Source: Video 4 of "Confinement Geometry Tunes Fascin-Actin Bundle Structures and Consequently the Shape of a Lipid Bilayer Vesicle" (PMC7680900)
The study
The authors encapsulate purified actin with crosslinking proteins in giant unilamellar vesicles (GUVs; no living cells) and study the actin structures formed and how they interact with the lipid membrane.

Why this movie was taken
It is one of a set in which GUVs with different crosslinkers are exposed to 488 nm light. This GUV holds actin with two crosslinkers, fascin (short) and α-actinin (long), each at a molar ratio to actin of 0.1. Single panel, greyscale: actin fluorescence only (ATTO 488-labelled actin, 10% of the actin); the membrane is not shown. The 488 nm light is both the imaging light and the treatment. Spinning disk confocal, 500 ms exposure, 1 frame every 2 s, clock 0 to 240 s. Scale bar 10 µm.

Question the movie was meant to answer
What, if anything, happens to the actin and to the outline of the vesicle during repeated 488 nm exposure?

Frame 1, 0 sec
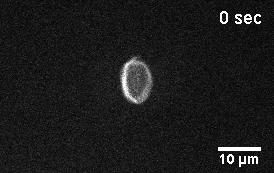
This is a cell-free system: purified actin filaments sealed in a giant lipid vesicle with two crosslinkers and, as far as the description goes, no motor. Fascin packs filaments tightly, roughly 6 nm apart, into stiff bundles, while α-actinin spans about 35 nm and makes looser ones; in other reconstitutions the two tend to sort into separate domains (PMC8478941). A bundle longer than the vesicle is wide must bend along the membrane, storing elastic energy and pushing outward, while membrane tension pushes back. The vesicle's outline reports that balance. The experiment asks whether repeated 488 nm light, absorbed by the dye on a tenth of the actin, upsets it, for instance by damaging filaments, crosslinkers or lipid.

At the start, the actin has already assembled and lies mostly at the periphery, forming a closed ring around a dimmer lumen that still holds some diffuse actin, either monomers or filaments too fine to resolve. More actin is bundled along one flank and into the adjoining pole than on the opposite side. The ring is oval, about 7.5 by 11 µm, with slightly tapered poles, so the bundles are probably holding a floppy vesicle out of round. The membrane is unlabelled, so its position is inferred from the actin.

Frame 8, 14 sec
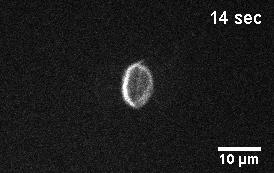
The actin shell keeps its shape through the first 14 s of exposure, so the balance between bundle stiffness and membrane tension has not visibly shifted. The ring is still closed and about 7.5 by 11 µm, and the same flank stays the most heavily bundled. The vesicle drifts by about a micrometre and its long axis tilts by about 10 degrees, carrying the actin-rich flank with it. It therefore behaves much like a rigid body, probably nudged by fluid flow or Brownian motion, as expected for crosslinked filaments that cannot slide freely past one another.

A short actin wisp projects from the pole where the ring tapers. It was already a faint nub at the start and now lies more obliquely, possibly through the same turn. It may be a bundle end pushing out a small membrane pocket, but without a membrane label that is a guess. Neither clear bleaching nor loss of bundles is evident, so any light damage is still too small to see.

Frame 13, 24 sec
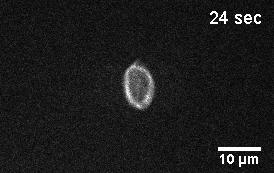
The actin shell still holds its elongated form, so ten more seconds of light have not measurably shifted the balance between bundles and membrane. The closed ring stays near 7.5 by 11 µm while its long axis swings about 15 degrees, mostly after 18 s. The polar wisp turns from oblique to nearly upright, as expected if it is anchored to the shell.

Actin looks more evenly spread around the ring: the formerly dominant flank dims, mostly by 16 s, while the far pole and the flank beside it now look comparably rich. Bleaching alone should dim all labelled actin together, and the lumen has not clearly faded. More likely the vesicle has rolled or shifted in depth, so the confocal plane cuts different bundles. A faint strand inside the ring at 16 s, lost by 20 s, fits a bundle on the curved wall passing through focus. Local bundle loosening could also redistribute signal, but the unchanged outline gives no support for it.

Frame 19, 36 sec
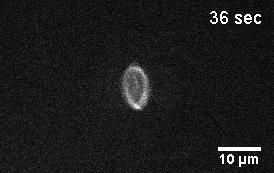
The actin shell stays closed and elongated, but its cross-section narrows from about 7.5 to 6.5 µm while its length stays near 11 µm, and the narrowing persists from about 28 s on. Most likely the vesicle is rolling or shifting in depth, so the optical section cuts a shell that is not round about its long axis at a new angle. In support, the total actin signal in the plane drops by about a sixth as the ring narrows, with only a slight rise in the lumen, as if part of the wall had left the section. Faint strands also cross the lumen at 26 to 28 s and again at 36 s, as expected when bundles on the curved wall enter focus, and the polar wisp fades to a faint nub. A real change, with bundles straightening and drawing the flanks inward, would look similar, and one plane cannot exclude it.

The long axis tilts further until 28 s, then swings back by 32 s. This reversal favours random rocking over steady turning. Bundled actin now looks densest at the pole opposite the wisp. No bundle breakdown is visible, and bleaching alone would not narrow the outline.

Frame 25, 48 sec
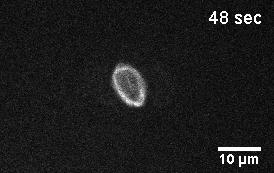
The actin shell returns to nearly its starting proportions: its cross-section widens from about 6.5 to 7.3 µm, mostly between 38 and 44 s, while its length stays near 11 µm. The actin signal in the plane recovers with it, to the starting level, so the earlier drop was not bleaching. This weakens the idea that the earlier narrowing was lasting remodelling by straightening bundles, and fits better with a shell that is not round about its long axis rolling through the optical section. A soft membrane flexing back could look similar in outline, but would not by itself explain the lost and recovered signal.

The long axis changes little until 44 s, then swings about 20 degrees by 48 s with a slight drift. The shell stays closed and carries the actin-dense pole and the faint wisp at the opposite pole with it, as expected of crosslinked bundles moving as one body. A faint strand, clearest from 46 s, runs roughly along the long axis inside the ring and turns with it, so it is probably a bundle attached to the shell or lying on its curved wall. No light-induced breakdown is evident.

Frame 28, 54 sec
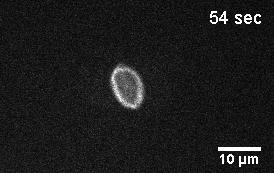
The actin shell remains a closed, elongated ring after 54 s of exposure, so the bundles still hold the vesicle out of round, with no sign of a lasting light-induced shift. The ring stays close to 7.5 by 11 µm, while its long axis swings back by roughly 5 to 10 degrees and the vesicle drifts about half a micrometre, continuing the passive rocking seen earlier.

The strand inside the ring loses its clear line by 50 s and leaves only diffuse lumen signal by 54 s. A bundle on the curved wall leaving the focal plane explains this more simply than disassembly, because similar strands have come and gone before while the ring persisted. Actin also looks more evenly shared between the flanks and the formerly densest pole, and the polar wisp is now barely a nub, both consistent with a slight roll. Local rearrangement of crosslinked filaments cannot be excluded, but overall ring signal shows no clear bleaching.

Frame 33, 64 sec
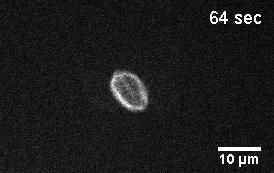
The actin shell still holds the vesicle out of round after 64 s of light: the closed ring stays near 7.5 by 11 µm, so the bundles show no sign of losing stiffness. Its long axis tilts slowly at first, then by roughly 10 degrees between 62 and 64 s, with a drift of about a micrometre. The passive rocking thus continues.

The polar wisp returns as a small pointed corner, clearest at 62 to 64 s, which supports its earlier fading as a loss of focus rather than disassembly. At 64 s the main arc of actin appears to curve across the corner's base, as if bundles round the pole while a few filaments splay past it, perhaps into a membrane pocket.

One flank again carries more actin than the other, mostly from 60 s, and faint lumen texture comes and goes. A slight roll bringing different bundles into the section explains both more simply than filaments migrating within a crosslinked shell. Clear bleaching is still not evident.

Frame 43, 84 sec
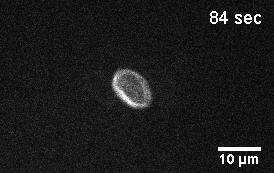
The crosslinked actin shell still keeps the vesicle out of round after 84 s of light. The ring remains closed and near 7.5 by 11 µm, so its bundles show no loss of stiffness. Passive rocking continues: the long axis wavers, ending roughly 5 degrees further over, and the vesicle drifts just under a micrometre.

The pointed actin corner at the tapered pole softens by 68 s, returns weakly at 74 and 80 s, and at 84 s the pole is smoothly rounded. Such flicker fits a small projection moving through focus better than repeated disassembly and regrowth.

By 84 s the contrast between flanks has sharpened: one carries a compact, dense band, while the other is dimmer and more diffuse. Its wall may now slope through the optical section, or its bundles may be splaying slightly; one plane cannot separate these. Because the dense flank and lumen keep their signal, uniform bleaching does not explain this imbalance.

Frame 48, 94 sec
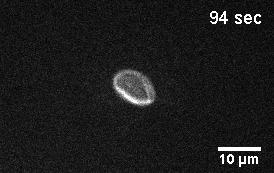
The actin shell still holds the vesicle elongated after 94 s of light, with a closed ring near 7.5 by 11 µm and no sign that its bundles are losing stiffness. Passive rocking continues: the long axis turns slightly by 90 s, swings back at 92 s, then tilts roughly 10 degrees by 94 s, and the dense flank turns with it.

The diffuse flank begins to show separate layers. By 94 s, a faint inner strand takes a straighter path toward the pole next to the dense band, while dimmer actin still bows outward beyond it, so the lumen tapers there. This strand may be a bundle on a sloping wall, brought into the section by a roll, or one that bends less than the membrane and cuts the corner. Either could explain the flank's earlier diffuseness, and one plane cannot separate them.

The dense band dims at 92 s but is strong again at 94 s, which argues against bleaching or bundle loss and for a brief shift in focus.

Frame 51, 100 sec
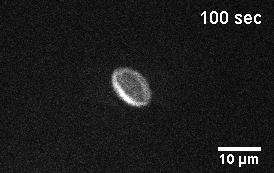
The actin shell stays closed and elongated through 100 s of light, near 7.5 by 11 µm, so its bundles still resist the membrane's tendency to round up. Its long axis turns gradually by about 10 degrees, carrying the dense flank with it, and the vesicle drifts roughly half a micrometre. This looks like more passive rocking.

The inner strand on the dimmer flank merges into a broad, diffuse band by 96 to 98 s, and by 100 s the lumen is more evenly oval instead of tapering toward one pole. A bundle on a sloping wall leaving the optical section would do this, and the simultaneous turn makes that likely. A strand that had cut the corner and then relaxed against the membrane would look similar.

The dense band broadens slightly and stays strong by 100 s, again as expected if the section cuts a bundled wall more obliquely, though loosening within the bundle cannot be excluded. Neither its signal nor the lumen's shows clear bleaching.

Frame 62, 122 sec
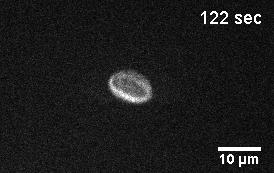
The crosslinked actin shell still holds the vesicle out of round after 122 s of light: its ring stays closed and near 7.3 by 11 µm, with no clear sign of lost bundle stiffness. The long axis turns by about 20 degrees by 108 s, swings most of the way back by 114 s, then turns out again by 122 s. The dense flank follows each time, which fits passive rocking of one body better than steady rotation or internal actin flow.

The flank opposite blurs by 118 s, and by 122 s an inner strand again cuts across toward one pole while dimmer actin bows outward beyond it. This repeats the arrangement at 94 s, so the strand probably persisted out of focus in between; that weakens the idea that it relaxed onto the membrane.

The lumen, however, is slowly filling with actin signal: it is now about a third above its level in the first 20 s, while the ring and the total signal in the plane have not fallen. Bleaching cannot do this. A wall sloping through the section could, and so could filaments or subunits starting to leave bundles above or below the plane. The broader, less intense dense band at 122 s fits either.

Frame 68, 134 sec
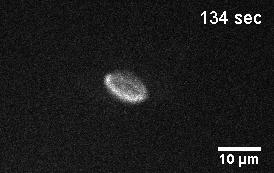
Actin signal is moving from the ring into the lumen. By 134 s the lumen is some 60% brighter than in the first 20 s, while the outermost wall dims and the total in the plane is only about 6% lower, so bleaching cannot be the cause. The section also narrows to roughly 6.2 µm across, mostly between 122 and 132 s, while its length stays near 11 µm.

A roll is still a good reading of the narrowing, because a similar one at 28 to 38 s reversed. But at that time the lumen brightened by only about an eighth and the total fell by a sixth; now the lumen gains far more and the total loses less. Actin leaving the bundles, as filaments or subunits, therefore gains weight. A dense wall sloping into the section remains an alternative, since the outer edge is also less sharp.

The dense flank loses its sharp band from 130 s, while the opposite flank blurs until its inner strand and outer layer no longer separate. A compact bright spot remains at one pole, probably where bundles bend sharply. The long axis holds its angle until about 128 s, then turns back slightly, by about 5 degrees.

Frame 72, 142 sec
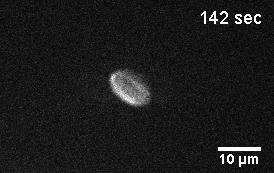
The shell's dense flank regains a compact band by 140 to 142 s, so bundles there persisted through the blurred phase. The recovery comes with a turn of roughly 8 degrees, mostly between 138 and 140 s, as expected if passive rocking brought that wall back into the optical section. Part of the earlier blur was therefore a sloping or defocused wall.

The recovery is only partial, however. The lumen dims briefly at 140 s but is still about 45% above its early level, and brightens again by 142 s, while the total in the plane stays almost constant. Actin having left bundles for the lumen thus remains possible alongside the roll.

On the opposite flank, an inner strand separates again from dimmer outer actin at 138 to 140 s, then is less distinct at 142 s, another sign that it moves in and out of focus. The bright spot at one pole spreads into a short arc.

The ring stays closed and nearly 11 µm long. Its width recovers only slightly, to roughly 6.6 µm, so the narrowing has not clearly reversed and bundle straightening remains possible. Wholesale breakdown is still not evident.

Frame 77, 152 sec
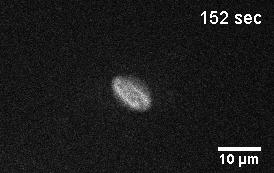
The ring gives way to a nearly filled oval by 152 s as actin signal keeps shifting inward. The lumen brightens step by step from 144 s, reaching about twice its early level, while the outer edge fades and the total in the plane holds within a few percent. Bleaching would not do this. The dense flank weakens from 144 to 146 s; a rim and an inner strand remain readable at 150 s, but by 152 s the lumen is as bright as much of the edge.

Two readings fit. The bundle-covered wall may be rolling into the section, which a softer edge supports. Or bundles may be losing filaments or subunits to the lumen; the gradual rise suits this, and because intact filaments normally shed only a few subunits per second from their ends, it would need severing or crosslinker release. A ring that returned with full contrast would favour the roll.

The shell spans about 10.5 by 6.3 µm: its width has stayed low since 130 s, and its length is beginning to shorten from 11 µm. Its axis wavers by about 10 degrees and it drifts roughly a micrometre, continuing the passive rocking.

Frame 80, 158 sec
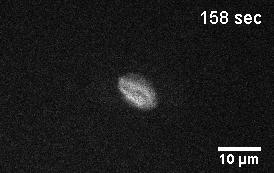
Some of the actin-lined wall can be made out again: at 154 s a small, slightly dimmer lumen shows near one pole, with a compact bright patch on the dense flank and a thin strand opposite. Bundles have therefore not all been severed or uncrosslinked, because scattered actin would be unlikely to reassemble in the same places within 2 s, and small shifts of the wall through focus still affect what is seen.

The ring itself does not come back. Lumen signal does not fall at 154 s and then creeps up, to slightly more than twice its early level, while the edge keeps fading and the total changes little. At 158 s the lumen is only a narrow, low-contrast slit between the dense flank and the inner strand, with dim actin still bowing outward beyond that strand. A mixture fits best: surviving bundles in a section with more diffuse actin, although a wall sloping persistently through the section could still mimic this.

The shell is now about 10 by 6.3 µm, shorter than the 11 µm it kept until about 138 s. Its axis tips by about 10 degrees at 156 s and swings back, with a drift of just over a micrometre, continuing the passive rocking.

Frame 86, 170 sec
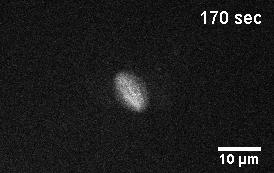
The peripheral ring is lost, and actin now fills the section around a central band. The narrow lumen breaks into a mottled texture by 160 to 162 s. From 164 to 168 s a denser strand runs along the long axis, with dimmer actin on both sides, and by 170 s it has blurred into a broad band, densest toward one pole. The interior has risen to about 2.4 times its early level and levels off from about 164 s, while the edge has lost a third and the total in the plane only about 12%: redistribution, not bleaching.

Part of this could still be the dense flank rolled toward the viewer, since a section grazing its bundles face-on would look filled and soft-edged. But the change built up over about 40 s without reversing, so real rearrangement gains weight: probably some bundles have released actin into the lumen while a remaining one lies along the axis. Widespread severing of everything fits less well, since a strand stays visible and the outline stays elongated.

The shell is about 10 by 6.2 µm, so it has shortened by nearly a micrometre since 138 s without widening again. Its axis turns about 20 degrees, mostly after 164 s.

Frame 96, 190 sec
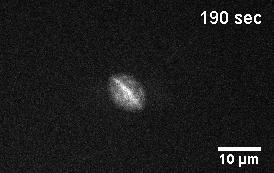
The actin shell now presents one dense, nearly straight bundle running almost pole to pole, with dimmer actin on either side. The broad band sharpens by 176 to 180 s, softens at 184 s, and is crisp again at 186 to 190 s, so crosslinked actin clearly survives three minutes of light. It may be the former dense flank rolled face-on. A curved wall should leave focus toward the poles, however, so its sharpness over most of its length also allows a flattened wall or a strut through the lumen. Around it, signal beside the bundle stays about twice the early lumen level and the ring does not return, as expected if actin from other bundles is now diffuse.

The shell widens slightly, from about 6.2 to 6.7 µm, but its length falls to about 9.5 µm. It is therefore not returning to its starting shape of 7.5 by 11 µm; it is becoming somewhat rounder. That suggests weaker outward push along the axis, although tilt of the axis out of the plane would also shorten it.

The axis turns about 25 degrees by 178 to 182 s, then partly returns by 190 s, as in the earlier rocking. Total signal is stable, so bleaching over this interval is slight.

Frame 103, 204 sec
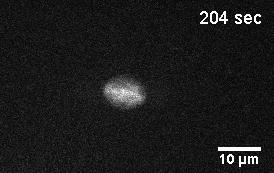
The actin shell makes its largest recent turn, about 30 degrees, between about 196 and 204 s, and the axial bundle turns with it. This shows the bundle is still mechanically tied to the shell. Brownian rotation of a body this size in water should typically be only about 10 degrees in 8 s, so gentle fluid flow probably contributes; nothing here requires force made by the actin itself.

The bundle broadens from 192 s and loses its sharp line by 196 to 200 s. By 204 s it is a wide, slightly bent band running almost pole to pole, with one flank dimmer than the other. A roll or depth shift that blurs the bundle and brings neighbouring wall actin into the section is a simple reading, because similar bundles have blurred and sharpened before. Loosening of the bundle is possible, and a return to an equally crisp line would argue against it.

The shell stays about 6.5 µm wide and close to 10 µm long, and neither the ring nor the dark lumen has come back despite the turning. Signal persists almost unchanged, so bleaching is slight and the outline is not yet close to round.

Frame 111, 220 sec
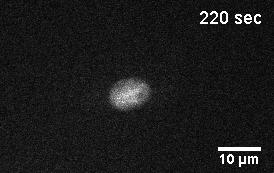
The axial bundle partly passes the test set in the last note: it regains a line at 206 s, blurs at 210 s and is clear again at 212 to 214 s. Filaments that had lost all their crosslinks would be unlikely to re-bundle in the same place within seconds, so complete loosening at 204 s is doubtful. The line stands out less from the surrounding actin than at 180 to 190 s, however, so partial thinning of the bundle or a shift in focus remains possible. By 214 s it also lies nearer one flank, as expected if it sits on the curved wall and the shell rolls. That weakens the alternative of a central strut.

The shell tips back by about 10 degrees at 206 s, then resumes the turn it was making before 204 s, in the same sense, and ends about 30 degrees beyond its angle at 204 s, mostly after 216 s. The bundle goes with it. By 220 s only a broad, mottled band remains.

The shell is now about 9.5 by 6.7 µm, still less elongated than at the start. Foreshortening by tilt is possible, but it is also what slow rounding would look like as the bundles yield. Total signal is steady, so bleaching adds little.

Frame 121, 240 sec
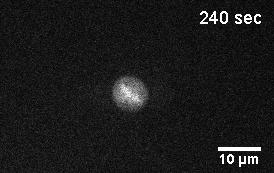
The vesicle loses most of its remaining elongation, so the actin no longer holds it far out of round. Its outline goes from about 9.5 by 6.7 µm at 220 s to 8.7 by 7.1 µm at 236 s, then nearly circular, about 8 µm across, at 240 s. Tilting a long body toward the viewer shortens it but should not widen it, and this outline widens while it shortens, so genuine rounding is likely. If bundles yield, they push less on the membrane, and tension can round the vesicle. A shell with a hidden wide third axis, turned toward the viewer, could still look the same.

Some bundled actin survives. A line is clear at 222 to 224 s, diffuses at 234 s, and a short, ragged band crosses much of the vesicle at 240 s, reoriented by about 50 degrees, mostly after 236 s. Around it the actin is diffuse and shows no peripheral ring.

The signal in the plane is only about 15% below its starting level, so severe bleaching is excluded. In other reconstitutions, light-excited dye on actin makes reactive oxygen species that sever filaments (PMC11957145). That would fit here, but is a guess without an unexposed control.

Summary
This cell-free system sets bent, crosslinked actin bundles pushing outward against vesicle tension. Initially, bundles formed a closed peripheral ring in an oval of about 7.5 by 11 µm. Until about 120 s the shell kept that form while rocking and drifting. A narrowing at 28 to 38 s came with a loss of signal from the plane, and both recovered, as expected of a roll. Wisps and inner strands came and went, probably crossing focus.

From about 100 s, and mostly between 125 and 165 s, actin signal moved from the ring into the lumen. The interior rose to 2.4 times its early level and the edge lost a third, while the total in the plane fell only about 12%. The ring did not return. A bundle then ran pole to pole, crisp at 186 to 190 s and less distinct later. Length fell from 11 µm (138 s) to about 10 µm (170 s) and 9.5 µm (220 s), and by 240 s the outline was nearly circular, about 8 µm across, with a band of actin still crossing it.

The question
During exposure, actin changes from a peripheral ring to mostly diffuse signal with a remaining band, and the outline changes from elongated to nearly round. Bleaching does not explain this. The best-supported reading is that bundles partly disassemble, release actin into the lumen and lose their hold on the membrane, so tension rounds the vesicle. Companion recordings of the same study support it: another fascin and α-actinin vesicle lost its bundle under longer exposures while its lumen brightened and its outline rounded, fascin-only bundles broke up into diffuse actin within about 90 to 120 s, but an α-actinin-only vesicle kept its bundles for 240 s of longer exposures while bleaching strongly. Two limits remain. The section also lost about a quarter of its area and its edge softened, so a dense wall rolled toward the viewer could account for part of the filling. And no unexposed vesicle is shown here, so light as the cause is likely but not proven by this movie alone.

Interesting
1. Actin leaves the ring before the vesicle rounds: lumen filling levels off from about 165 s, but marked rounding comes after 220 s. Perhaps the few bundles left can still prop the vesicle until they weaken or shorten. Confidence in the order is moderate. Rapid z-stacks with a membrane dye would test it.

2. Some bundled actin survives to the end. Since α-actinin bundles alone resist the light in the companion recording, α-actinin may hold a remnant together after fascin-linked packing is lost; this is a guess. Dye on actin can generate reactive oxygen that severs filaments, and antioxidants stop light-driven remodelling elsewhere (PMC11957145). Labelled crosslinkers, oxygen scavengers, and dose-matched light the dye does not absorb would test this.

3. The vesicle turns in bursts, about 30 degrees around 196 to 204 s and about 30 more in the same sense by 220 s. Gentle flow is likely; shape relaxation could contribute. I am confident of apparent turning, but not its cause. Tracer beads and immobilised vesicles would separate these.

